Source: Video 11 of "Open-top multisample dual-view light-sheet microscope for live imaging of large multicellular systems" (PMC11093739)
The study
The authors build a light-sheet microscope with two opposing detection and two opposing illumination objectives, and a holder for up to four sample chambers open from above. They test it on live organoids, gastruloids and Hydra.

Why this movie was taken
To show that perturbation experiments can be run in parallel. Mouse intestinal organoids express the Fucci2 cell-cycle reporter: hCdt1-mCherry (nuclei in G0/G1) and hGem-mVenus (nuclei in S/G2/M). Display is magenta and cyan; the text does not say which colour is which reporter, or whether all cyan signal is reporter. Four panels, left to right: control, NaCl, PGE (probably prostaglandin E) and forskolin (a drug that raises cAMP). Doses and time of addition are not given in the text available here. Each panel is a maximum intensity projection. The printed clock runs from 0 to 4 h 54 min over 99 frames, about 3 min apart. Scale bar 50 µm.

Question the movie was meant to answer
How do the size, shape and reporter signal of the organoids behave over about 5 h in each condition, and do the conditions differ?

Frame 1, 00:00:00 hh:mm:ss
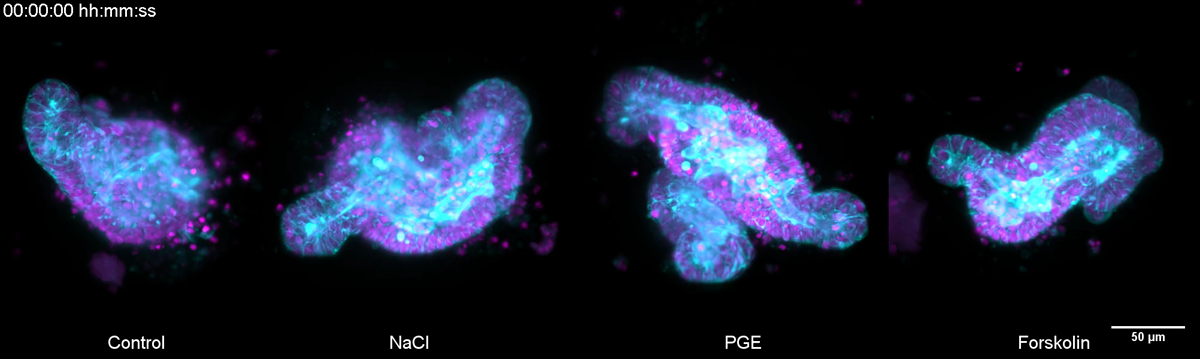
Each organoid is a closed, single-layered mouse intestinal epithelium, with its apical surface facing an inner lumen and its basal surface facing the matrix. In such organoids, stem, Paneth and dividing cells occupy the crypt-like buds, while differentiated absorptive and secretory cells line the central villus-like region and shed dying cells into the lumen.

The treatments probably probe fluid balance. Forskolin raises cAMP, as PGE is expected to do through EP receptors. In other intestinal organoids, cAMP opens apical CFTR channels, and chloride, followed by sodium and water, inflates the lumen. Added NaCl, if hypertonic, should instead draw water out of the cells.

At the first time point all four organoids are already budded, with one clear bud in the control and two or more in the others. None is ballooned: the PGE close-up shows a thick, columnar wall packed with nuclei around a folded lumen holding bright material and rounded bodies, probably shed cells and secretions. The abundant nuclear signal in the central wall fits hCdt1-mCherry in G0/G1 cells. The other channel outlines cell borders and the apical surface as well as the lumen, so it cannot be read simply as nuclear hGem. The organoids differ in starting size and shape, so each is best compared with itself.

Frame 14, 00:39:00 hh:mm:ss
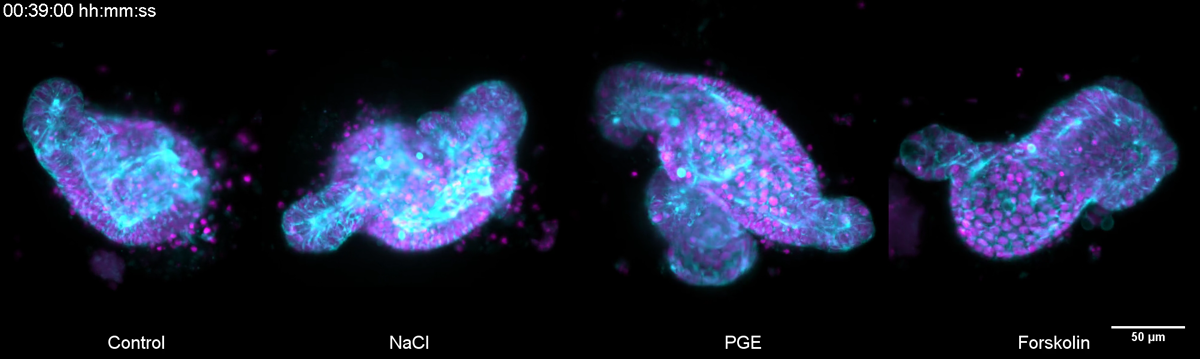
All three treated organoids start to change between about 0:27 and 0:33 after a flat baseline, so the treatments probably reached them then. The forskolin and PGE organoids have begun filling their lumens with fluid, as expected if raised cAMP is opening apical CFTR channels (known from human intestinal organoids, PMC10937908) so that water follows chloride and sodium inward. Forskolin leads: it is unchanged at 0:30, its luminal signal fades by 0:33, and by 0:39 its projected area is about 30% above the start. The small bud's lumen opens too, so pressure probably spreads through a connected cavity. PGE lags slightly, about 10% larger by 0:39, with its lower bud also swelling.

The wall accommodates this volume by stretching: tall, crowded cells become shorter and broader, and their mCherry-type nuclei spread apart. Division could not add this much area in minutes. The control lumen stays bright, which argues against bleaching; lost glare also unmasks nuclei, so their clarity is not new hCdt1 expression.

The NaCl organoid does the opposite. It shrinks by about 5% all round its outline from 0:30 and its signal brightens, as expected if added salt draws water out and compacts the cells. Control keeps its size.

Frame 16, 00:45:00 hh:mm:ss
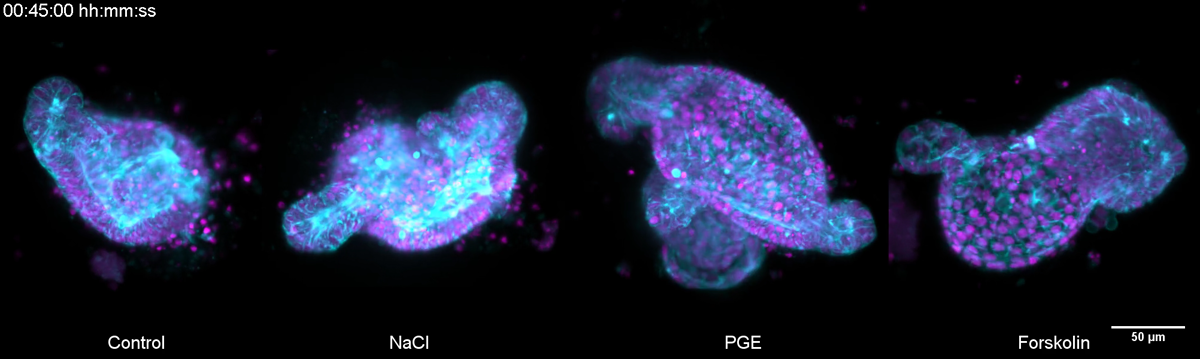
The forskolin and PGE organoids keep filling together, with forskolin still ahead: its projected area reaches about 1.5 times the start by 0:45, against about 1.25 for PGE. Fluid is opening PGE's folded central lumen. The bright streak across it, probably folded apical surfaces and trapped contents, breaks up by 0:42 and is largely gone by 0:45, while the upper wall bows outward. There the epithelium goes from a crowded columnar row to a thinner sheet with nuclei farther apart, as expected if the cells are stretching.

The stretch is uneven. PGE's lower central wall stays thick, and its right-hand bud keeps its narrow form while the upper-left bud is pushed outward. Forskolin's central region balloons and its nuclei spread, but the broad right lobe keeps a thicker wall. In other mouse intestinal organoids, prostaglandin E2 inflates the lumen within 15–30 minutes without opening mature buds, whose actomyosin tension makes villus cells the easier ones to deform (PMC11999871); a similar difference is likely here, though local folding could contribute.

NaCl shrinks only slightly further, to about 6% below its starting area, with its bright lumen retained. Control holds its size.

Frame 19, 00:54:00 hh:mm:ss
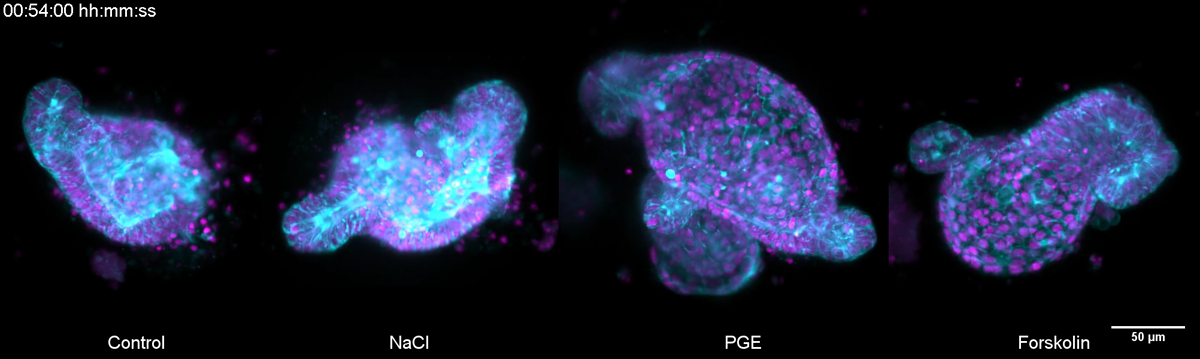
Fluid keeps entering the PGE organoid, and its central epithelium flattens further to hold it. The upper and right walls move outward in every frame, the marginal nuclei become a thin, spaced row, and cell borders now resolve as a polygonal net around separated nuclei. This continuous sheet suggests the junctions remain sealed, as retaining pressure requires. The thick lower wall has begun to yield too: its bright apical line fades and widens. Inflation also exposes a rosette of crowded nuclei around a bright centre, probably a crypt bud seen end-on that has not flattened.

Forskolin reaches its limit first. Its central region bulges until 0:51, when the organoid covers about 1.5 times its starting area, then by 0:54 its wall and the right lobe's tip have both drawn in and roughly 7% of that area is lost. The left bud moves inward from 0:48, before the centre turns, perhaps because wall tension pulls it toward the inflated centre. The reversal means fluid is now leaving faster than it is secreted, or the stretched wall has begun to contract.

NaCl stays at its shrunken size, about 6% below the start, so the water loss has levelled off. Control shows no change.

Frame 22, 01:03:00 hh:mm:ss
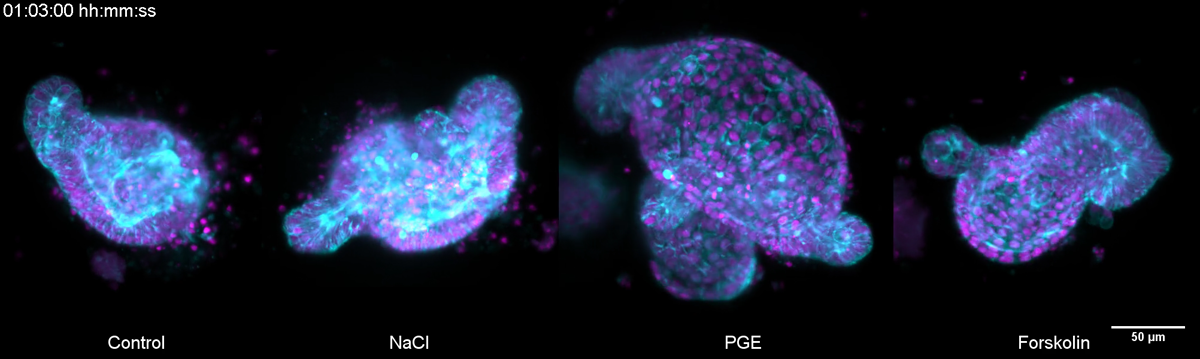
The forskolin organoid goes on losing luminal volume, while PGE keeps inflating. Forskolin's loss is slow at 0:57, then speeds up at 1:00 and 1:03, by which time about two thirds of the area it had gained is gone. Its nuclei crowd together again, the rim thickens, and a bright apical line reappears inside it, so the stretched cells are regaining height as pressure falls. This quick, coordinated recoil suggests stored elastic or actomyosin tension. Fluid probably escapes through a small leak at junctions or a shedding site, though no breach or expelled material is visible; reabsorption is less likely while cAMP stays high. The left bud still moves inward as the centre shrinks, so its earlier retraction need not reflect inflation and may have been early contraction.

PGE's upper wall still advances, with its marginal nuclei in a thin row, and its area reaches about 1.6 times the start, so its epithelium still holds pressure. NaCl stays about 5–6% smaller than at the start and control is unchanged. Neither deflates with forskolin, which argues against a shared disturbance.

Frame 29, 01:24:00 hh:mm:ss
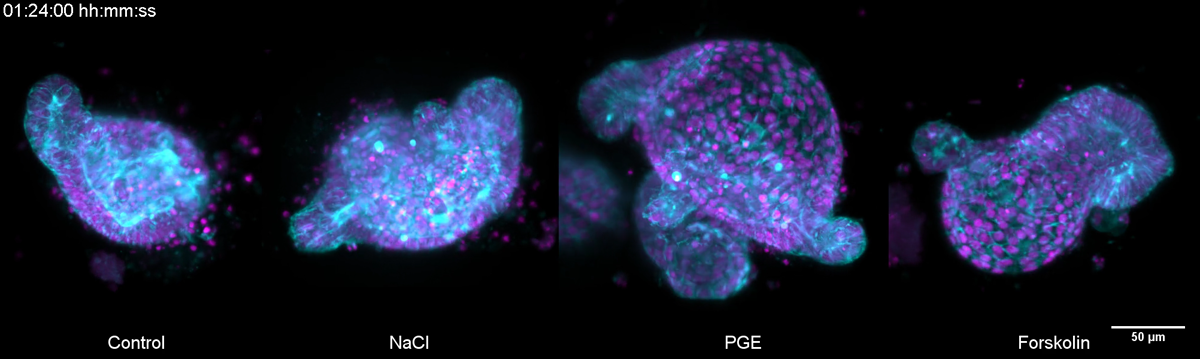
The forskolin organoid is refilling, so its collapse was reversible. Its central region barely grows until about 1:09, then its wall moves steadily outward from 1:12. The cells flatten again: their nuclei spread apart and the bright apical arc along the lower wall fades, while the right lobe keeps its tall, columnar wall. Secretion probably continued throughout, and a transient junctional leak resealed; relaxation after active contraction could also contribute.

PGE now makes the same turn later. Its upper wall creeps outward until about 1:18, then drops back by 1:21 and further by 1:24, with nuclei drawing closer. At 1:24 a faint, nucleus-free bulge stands on the upper-right wall, probably luminal material pushed out beneath the matrix or one very thin patch of wall. Two organoids reversing at different times fits a pressure limit reached independently in each.

NaCl begins to recover from its shrinkage, from about 5% to about 3% below its starting area. From 1:06 its luminal glare fades quickly and separated nuclei appear in the lower-right wall, while the left bud retracts. In other cells, shrinkage activates NKCC1, which brings ions and water back in (PMC11876703); similar recovery, slight lumen filling or both could act here. Control keeps its shape.

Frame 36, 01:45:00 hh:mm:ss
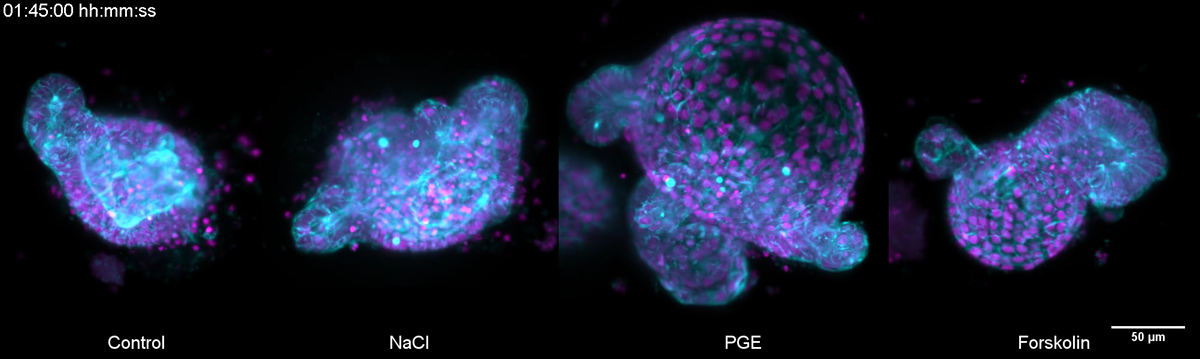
The PGE organoid is refilling, so its brief collapse was reversible too, and its epithelium must seal well enough to hold pressure again. Its central wall moves outward from 1:27, fastest until about 1:39, then slows as the stretched sheet probably resists more; by 1:45 the organoid is larger than before the loss. The nucleus-free bulge on the upper-right wall fades into the outline by about 1:36 as the wall advances beneath it. The upper and right-hand cells flatten: their nuclei move apart and the marginal ones form a thin row, while cell borders turn from compact polygons into longer strands. The lower wall, next to the buds, stays crowded, so strain concentrates in the villus-like region. Bright rounded bodies, probably shed cells, persist there.

Forskolin's refilling peaks at about 1:33, at 1.4 times its starting area. It then loses roughly a tenth of that area between 1:36 and 1:42, deepening the notch beside the left bud. This second, gentler loss supports cycles of secretion and leakage, although contraction remains possible.

NaCl continues its recovery and is within about 1% of its starting size by 1:45. Its luminal glare keeps fading and its left bud becomes shorter and rounder. Control barely changes.

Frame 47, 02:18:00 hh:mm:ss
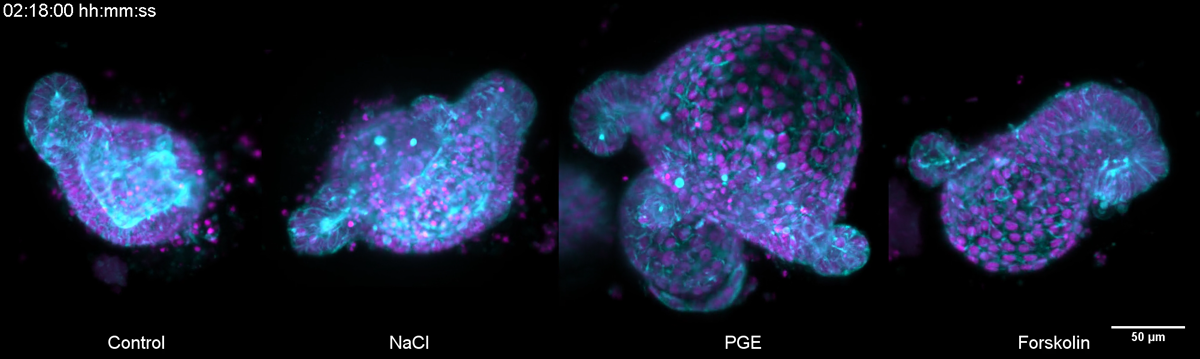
The PGE organoid goes through a second cycle of fluid loss and refilling, faster and deeper than its first. Its right-hand wall drops inward by about 14 µm in the single step between 1:48 and 1:51, crowding the nuclei. At 1:51 a granular, nucleus-free mass about 30 µm wide lies outside the upper-right wall, in the zone the epithelium vacated and at the site of the 1:24 bulge. It stays there until about 2:00, when the returning wall covers it. This is probably expelled luminal contents held against the matrix, and it supports a local leak at a recurring weak site over contraction alone, although no hole is visible. The centre then advances steadily, recovers its size by about 2:12 and is largest at 2:15. By 2:18 the upper-right wall flattens and draws in again, so a third loss is starting. Too little time passed for division to replace lost tissue.

The lower PGE bud also distends, its nuclei spreading apart, so crypt-like regions are not fully protected from pressure.

Forskolin's centre widens slowly, by about 10% in area by 2:15, suggesting secretion slightly exceeds leakage. NaCl is back at its starting size by about 1:57; control holds its size.

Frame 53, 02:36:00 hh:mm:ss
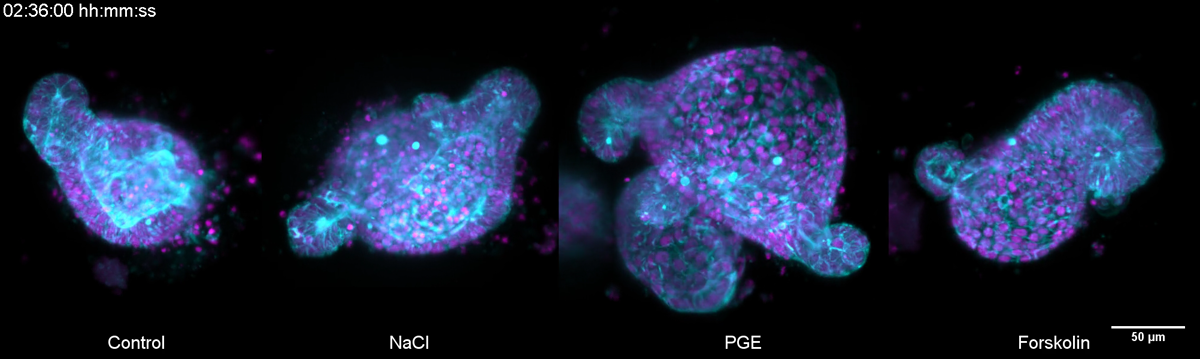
The PGE organoid goes through two losses in under 20 minutes. The one that began at 2:18 pulls the right-hand wall in by about 10 µm by 2:21 and the upper wall a little more by 2:24. The centre then regains only about half of this by 2:33, before dropping again in the single three-minute step to 2:36. Nuclei crowd and spread with each swing. Slow filling with abrupt release fits steady secretion against a leak that opens near a pressure limit, and failure at a smaller size than before suggests that resealing leaves a weak site. From 2:18 to 2:36 the upper-right wall has a gap between nuclei covered only by a thin, smooth rim. It lies near, though not exactly at, the earlier mass, and is probably an overstretched patch; no new material is clearly expelled. As the centre drops at 2:36, the right-hand wall of the lower bud also thickens, so pressure there may be falling too.

Forskolin's centre contracts by about 10% between 2:18 and 2:27 and, unlike PGE, does not refill: its nuclei stay closer together and its left bud remains drawn in. Leakage now probably matches secretion, or the wall is holding tension. Control and NaCl keep their size.

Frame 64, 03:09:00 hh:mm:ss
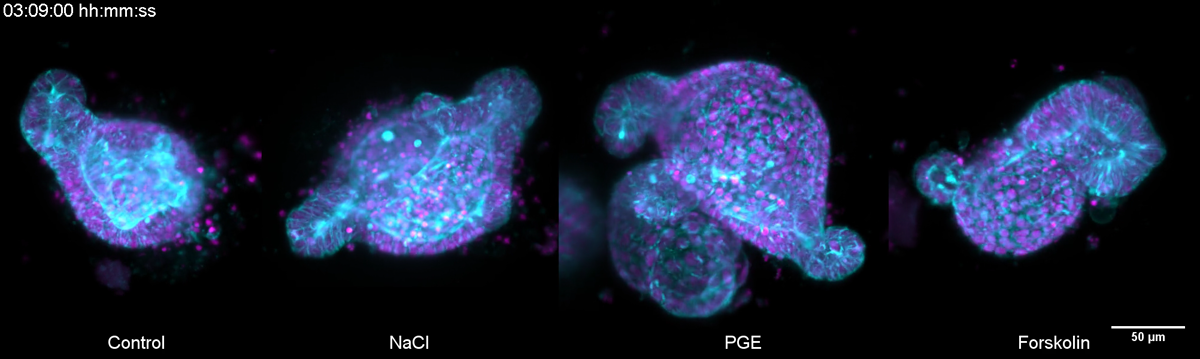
The PGE organoid sinks further, refills weakly and then loses fluid again, so it is no longer regaining its earlier volume. Its central wall falls by another 8 µm to 2:39, recovers only about 4 µm by 2:54, then stays roughly level until 3:03, well short of its size before the last drop. It falls again from 3:06 and more deeply by 3:09: the nuclei crowd, cell borders become compact polygons and the rim thickens. The low plateau suggests secretion balanced by leakage before a larger release, although contraction could add to the drop. No expelled material marks an exit site.

The lower PGE bud now shows itself as two overlapping lobes. The lobe nearer the right-hand bud caves in and thickens at 2:39, just as the centre drops, while the rear lobe stays distended. The caved-in lobe then refills and is still widening at 3:09 while the centre shrinks. A shared release followed by opposite changes suggests lumens that connect only partly.

Forskolin's centre shrinks by a few percent, its nuclei pack closer, and the left bud's open lumen narrows to a bright core. This fits waning net filling, probably through leakage or reduced secretion. Control and NaCl keep their size.

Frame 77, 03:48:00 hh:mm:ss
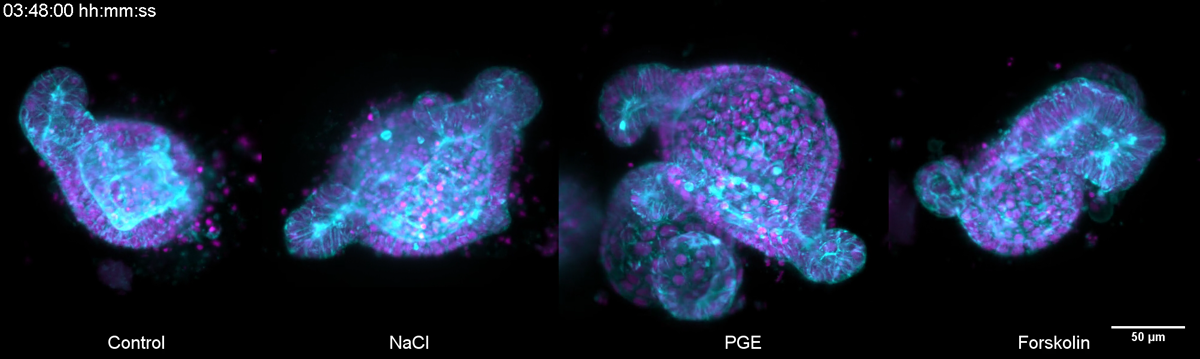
One lobe of the PGE organoid's lower bud now runs its own cycle of filling and abrupt emptying. Still wide at 3:12, it collapses by 3:15 to a compact rosette of crowded cells, when the centre has already stopped shrinking. It is a small thick-walled sphere by 3:21, widens with scattered nuclei by 3:36 and stays open at 3:42, then collapses again in the single step to 3:45. The rear lobe of the same bud stays open with flattened nuclei through both collapses. This strengthens the case for a partly separate lumen with its own leak, although bud contraction could contribute. The centre, smallest at about 3:12–3:15, refills until about 3:36, its nuclei spreading, then draws in gently. By 3:48 its upper-right wall flattens, near the earlier expelled mass, as if that region slackens first; nothing is expelled.

The forskolin organoid deflates until about 3:27, when its area is still about 18% above the start, then begins to refill very slowly, by 3–4% by 3:48. Its right lobe folds around a bright apical seam and its central cells remain crowded. Secretion probably overtakes leakage only narrowly.

Control and NaCl hold their size.

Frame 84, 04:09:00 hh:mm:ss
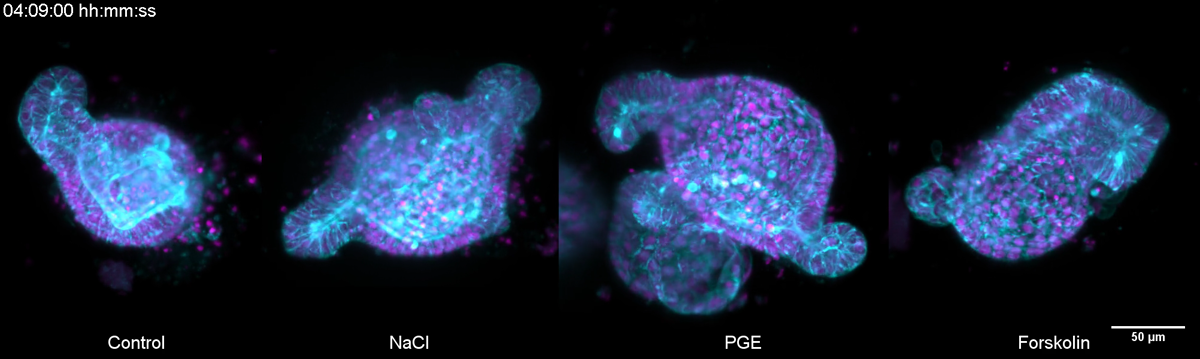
The forskolin organoid's slow refilling continues and gains pace, so its secretion had not failed. Its central region is still compact at 3:51, moves outward most clearly between 3:57 and 4:00, then keeps growing steadily, gaining about 8% in area over the interval. The nuclei spread apart, the notch between centre and right lobe fills out, and the left bud is nudged outward. The right lobe unfolds while its wall stays tall and its apical seam bright, so the flatter central cells again take most of the strain. Probably a leak resealed, although relaxation of a contracted wall could add to the change.

In PGE, the front lobe of the lower bud is small and rosette-like again at 3:51, reopens from 3:54 and is widely distended by 4:03. The rear lobe, open until then, draws its outer wall inward from about 4:00, so some fluid may pass between the two. Meanwhile the centre slowly loses volume, its upper wall sinking and its nuclei crowding closer by 4:09. Filling of the front lobe during these losses again favours partly separate lumens, although some fluid could pass from centre to bud. The slow central loss suggests a small leak rather than abrupt release.

Control and NaCl keep their size.

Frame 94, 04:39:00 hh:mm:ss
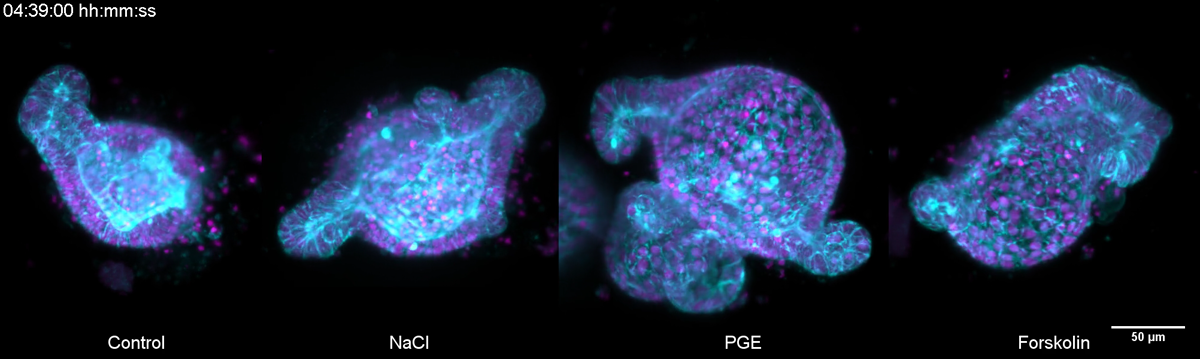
The PGE organoid's compartments exchange roles: its centre refills steadily while its lower bud empties. The central wall barely moves until about 4:18, then advances upward and to the right until 4:39, with nuclei spreading and gaps opening between them, so the epithelium still seals and secretes after hours of cycling. In the bud, the rear lobe is already reduced, while the front lobe stays distended until 4:27 and then collapses in one step by 4:30, leaving two thick-walled lobes packed with nuclei. Because the centre was already filling before the front lobe emptied, fluid from that lobe cannot explain all of its gain. This fits local leakage or contraction in the bud, although some transfer between compartments remains possible.

In forskolin, the centre keeps filling, with a further 9% gain in area, and its nuclei separate, but the left bud's lumen narrows around a bright core and the right lobe remains tall and folded. Crypt-like regions therefore need not inflate with the centre, probably through stiffness or contraction.

NaCl shows slightly clearer buds without a change in size, suggesting minor remodelling. Control keeps its size.

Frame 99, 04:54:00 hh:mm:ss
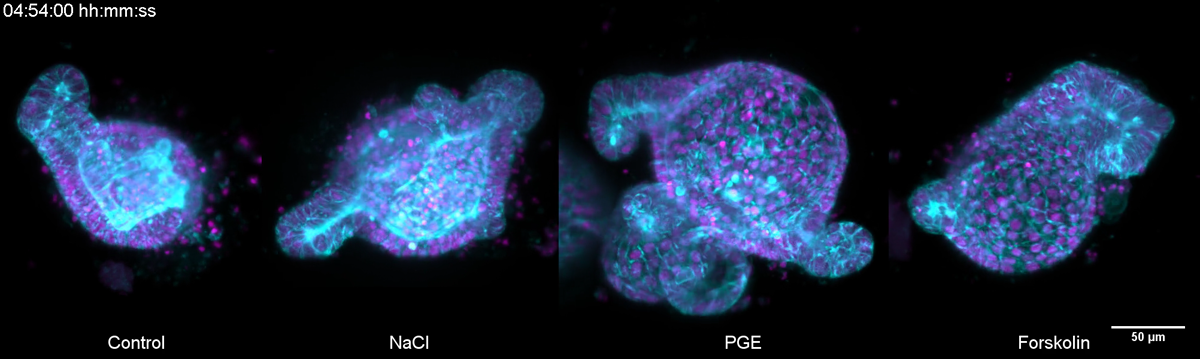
The forskolin organoid keeps filling to the end of the movie, gaining another 5% in area and finishing at about 1.5 times its starting size, close to its first peak at 0:51. Its epithelium is therefore still secreting and mostly holding pressure after nearly five hours. Its central wall edges outward while the nuclei spread and cell borders lengthen into strands. The right lobe keeps its tall, columnar cells and the left bud stays narrow, so the flatter central cells again take the strain.

The PGE centre still expands, but only by about 3 µm at its right-hand wall, and ends well below its 2:15 maximum, with no new drop. Leakage, wall resistance or both may nearly balance secretion. Its lower bud starts to reopen, with nuclei and borders slightly farther apart.

NaCl, after its early shrinkage and recovery, ends about 5% larger than it began, against about 2% for control, with sharper bud folds. Overall, swelling with repeated reversals occurs only in PGE and forskolin, consistent with cAMP-driven secretion against intermittent leaks, although contraction is not excluded; NaCl instead gives one small shrinkage. With one organoid each, these differences are suggestive, and changing nuclear visibility mostly reflects stretching and luminal clearing rather than cell-cycle change.

